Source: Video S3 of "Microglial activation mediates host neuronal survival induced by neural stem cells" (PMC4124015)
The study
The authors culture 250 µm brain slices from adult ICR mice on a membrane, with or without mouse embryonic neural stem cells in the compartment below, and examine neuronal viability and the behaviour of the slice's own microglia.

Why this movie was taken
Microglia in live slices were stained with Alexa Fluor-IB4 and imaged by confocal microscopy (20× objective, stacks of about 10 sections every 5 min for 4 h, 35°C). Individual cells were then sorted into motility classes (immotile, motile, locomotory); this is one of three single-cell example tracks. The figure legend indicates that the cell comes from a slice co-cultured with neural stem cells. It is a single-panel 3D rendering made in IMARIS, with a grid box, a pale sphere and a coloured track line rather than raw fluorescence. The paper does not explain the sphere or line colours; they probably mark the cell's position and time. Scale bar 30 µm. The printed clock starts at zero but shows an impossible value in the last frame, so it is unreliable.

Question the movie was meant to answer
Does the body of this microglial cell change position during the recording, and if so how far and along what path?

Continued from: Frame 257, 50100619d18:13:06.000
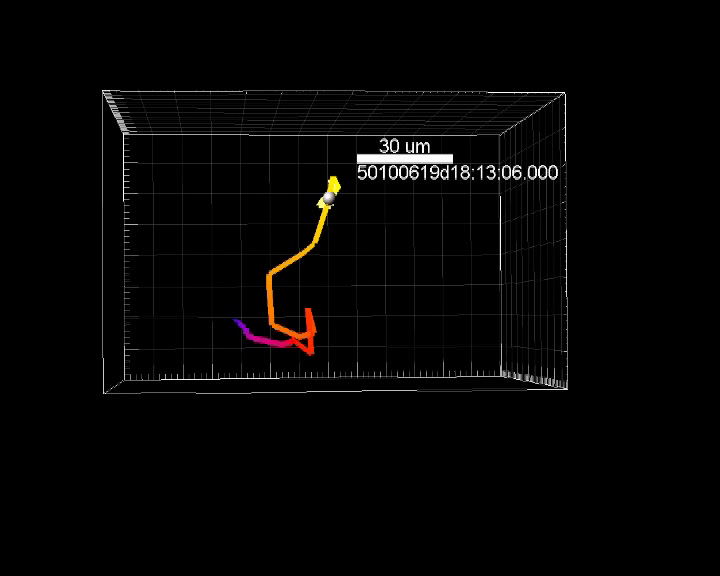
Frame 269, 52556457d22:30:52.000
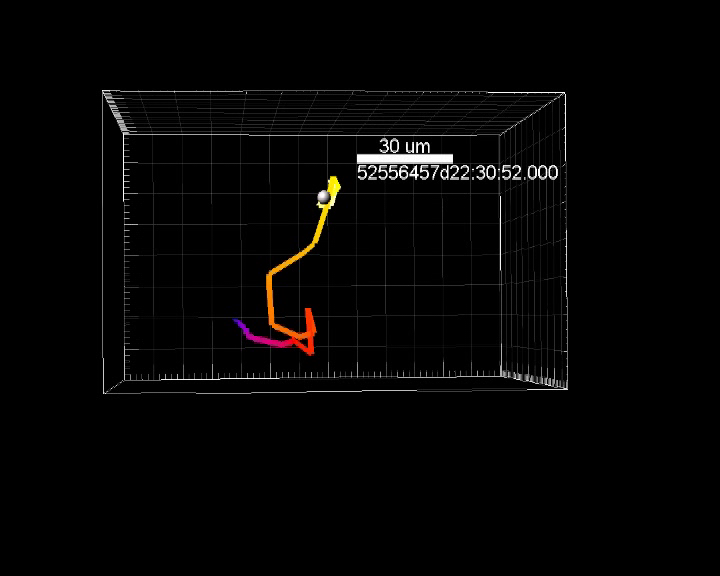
The microglial cell has almost stopped advancing: its tracked centre shifts sideways by only about 2 µm in one clock step, or about 0.2 µm/min at 9-10 min per step. It remains about 45 µm from its start after some 127 µm of path, so the small shift erases almost none of its net travel.

Three successive short moves of about 3.5, 4 and 2 µm, each in a different direction, strengthen the view that the cell has lost its dominant front. Probably competing protrusions are extending and retracting without enough grip for myosin contraction to carry the body forward. This last shift is so small that process movement, slice drift or tracking error could account for all of it; drift alone reaches about 2 µm per time point at times in the sister recordings. Its direction should therefore not be read as another turn.

The cell escaped its earlier near-stall with a 7.5 µm move, so one small step does not show arrest. Further small moves would support settling; a long stride would mean another brief pause.

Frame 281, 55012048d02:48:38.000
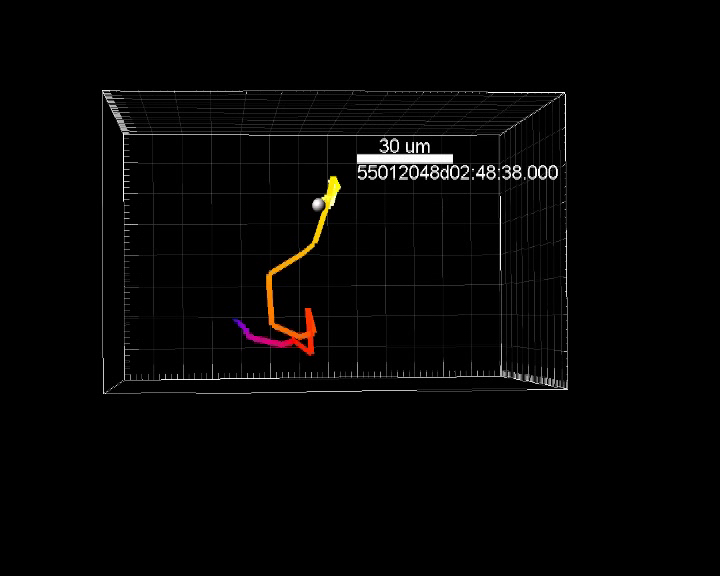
The microglial cell is still creeping back from its farthest point. It has neither stopped nor resumed long strides: its tracked centre moves about 3 µm in one clock step, or about 0.3 µm/min at 9-10 min per step. It now lies about 42-43 µm from its start after some 130 µm of path, slightly to one side of its outgoing route.

The last four moves total about 12.5 µm but carry the centre about 9.5 µm from the farthest point. I therefore overstated their disorder: this is a slow, fairly coherent retreat. Probably a weak front facing back toward the start is gripping tissue while myosin contraction draws the body after it. Gradual retraction of a long process, or slow slice drift, could produce the same shift of about one body width.

The cell has reached the edge of the drawn cluster, so any further path must turn back inward. That would favour local searching over a sustained return.

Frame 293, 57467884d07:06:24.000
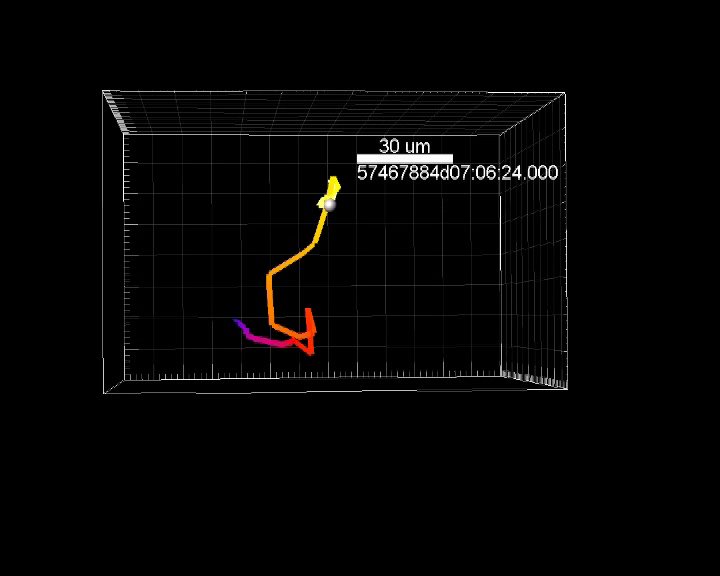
The microglial cell has given up its slow retreat and turned back sharply across its own route, so it now appears to be moving locally rather than heading home. Its tracked centre moves about 3.5 µm sideways in one clock step, or about 0.4 µm/min at 9-10 min per step, and returns to the outgoing line, just crossing it. It lies about 45 µm from its start after some 134 µm of path.

The coherent retreat I described last time was therefore short-lived. Since the farthest point, five short moves total about 16 µm but leave the centre only about 8-9 µm away. Probably no single front now dominates, and small protrusions on different flanks take turns pulling without a long stride following.

This shift undoes the sideways part of the two preceding moves but not the ground given up along the route. A process extending and retracting, or tracking error, could explain the sideways excursion while the body stayed nearly still; the retreat along the route remains. The net travel of several cell-body widths is unaffected. Local settling is now favoured, but no target or stop signal is visible.

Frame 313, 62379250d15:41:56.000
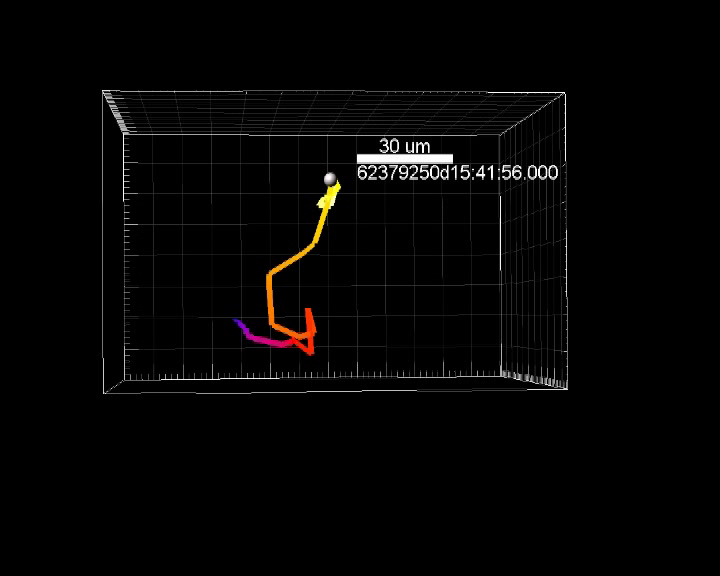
The microglial cell has regained a consistent direction and moved back to almost exactly its farthest point, so it is shuttling locally rather than settling in place. Its tracked centre makes two moves of about 4 µm, turning only about 30° between them, each about 0.4 µm/min at 9-10 min per step. It now lies about 51 µm from its start after some 142 µm of path, within about 1.5 µm of its previous farthest position.

The slow retreat has thus been undone, and my preference for settling was premature. Probably the front facing outward has regained grip and myosin again draws the body forward, but each move is less than half a long outward stride. Turning back here again would fit a local barrier or bounded searching, though neither is yet shown.

A process that retracted and then re-extended could also shift the IB4 centre by this roughly one body width, with the body moving little. The net travel of several cell-body widths still stands.

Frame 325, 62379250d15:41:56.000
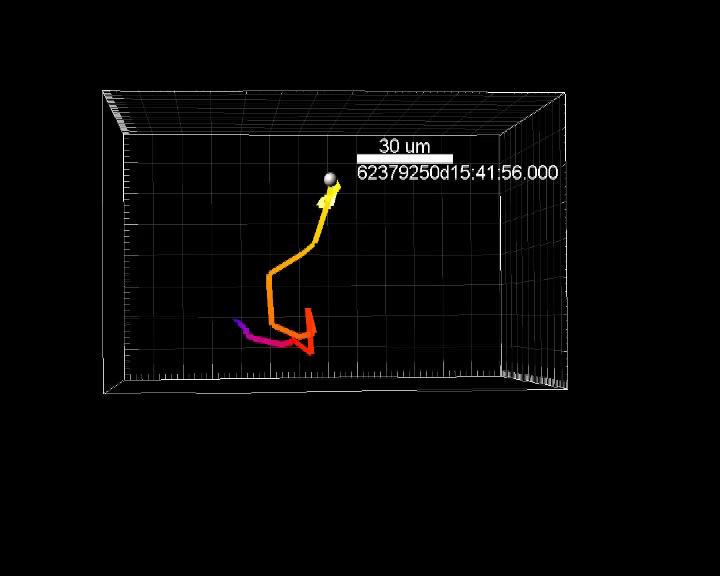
The microglial cell does not change position here and remains about 51 µm from its starting site, near its farthest point. The clock has not advanced either, so this is almost certainly the same sampled time point shown for longer. It is not evidence that the cell has arrested, reached a target or met a barrier.

The answer about travel therefore stands: the tracked centre has moved several cell-body widths along a winding path of about 142 µm, with an early tangle, a sustained outward run and then local back-and-forth movement. Crawling of the body remains the best explanation for the long run. The last local moves could still be a process retracting and re-extending, and whether the outward-facing front keeps its grip or loses it again can only be judged from a new time point. One track cannot show whether neural stem cells influenced this behaviour.

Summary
A microglial cell, stained with IB4 in a living adult brain slice, changes its tracked position through three phases. In the first (clock 0 to 30454910d), it leaves its start, surges and nearly stalls (18176338d), then reverses sharply. About 65 µm of path leaves it only about 12 µm away. In the second (to 45189191d), it runs outward: six moves of about 4-12.5 µm add about 48 µm over 52 µm of path. In the third (47645037d to 62379250d), it moves back and forth in steps of about 4 µm or less and returns to within about 1.5 µm of its farthest position.

The clock cannot give the duration. Sister recordings with readable clocks advance about 9-10 min per time point, not the stated 5 min; at that pace the 25 steps span about 4 h, the stated recording length, and the mean path speed is about 36 µm/h. In other work, mobile reactive microglia in adult slices average 13-19 µm/h and neonatal hippocampal microglia about 36 µm/h [PMC12782555]. A 5 min interval would give about 68 µm/h over only two hours. In other migrating cells, actin pushes the front forward while myosin brings up the rear. Stable polarity probably sustained the run, and competing fronts the turns, but neither cell shape nor molecular activity is visible.

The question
Yes, most likely: the body changes position. The tracked centre finishes about 51 µm from its start, several cell-body widths, after about 142 µm of projected path. The route is an early tangle, a persistent outward run, then local shuttling. Frames at 0, 18176338d, 35366338d, 50100619d and 62379250d show this. By contrast, the study's example of a motile, non-locomotory cell stays within about 5 µm over as many time points. The movie clearly shows distance and path for the tracked point, but answers only partly for the body: raw fluorescence, neighbouring cells and reliable time are absent, and depth movement is underestimated. In the sister raw recordings the slice drifts about 1 µm per time point, at most about 2 µm, so drift could explain the smallest steps but not the long strides. A tracking switch is the stronger rival for single long steps, because stained cells there lie only about 10 µm apart. A stem-cell effect cannot be judged.

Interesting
1. The cell shifts from tangled to persistent movement around 30454910d-35366338d. It may have stabilised one front or met a cue such as ATP. I am moderately confident of the shift, but not of its cause. Image an actin reporter while blocking P2Y12, and correct for drift using neighbouring cells; reactive microglia can lower P2Y12 [PMC12782555], so check its expression too.

2. Long strides often alternate with short ones, although two long strides in a row (42733632d-45189191d) break the pattern. This could reflect saltatory crawling, with myosin pulling the body up to a gripping front, or pauses at neurons, as mobile reactive microglia make in prion-infected slices [PMC12782555]. Confidence is low: few steps, one cell. Image every 20-30 s with neurons labelled, with and without blebbistatin, segmenting body and processes separately.

3. The cell turns back near its farthest point, then returns there. This could mean a barrier, a local target or bounded searching; process movement could also shift the tracked centre. I am fairly sure of the return, but not its meaning. Co-stain vessels, dying cells and matrix, then compare turning sites across many cells with and without stem cells.

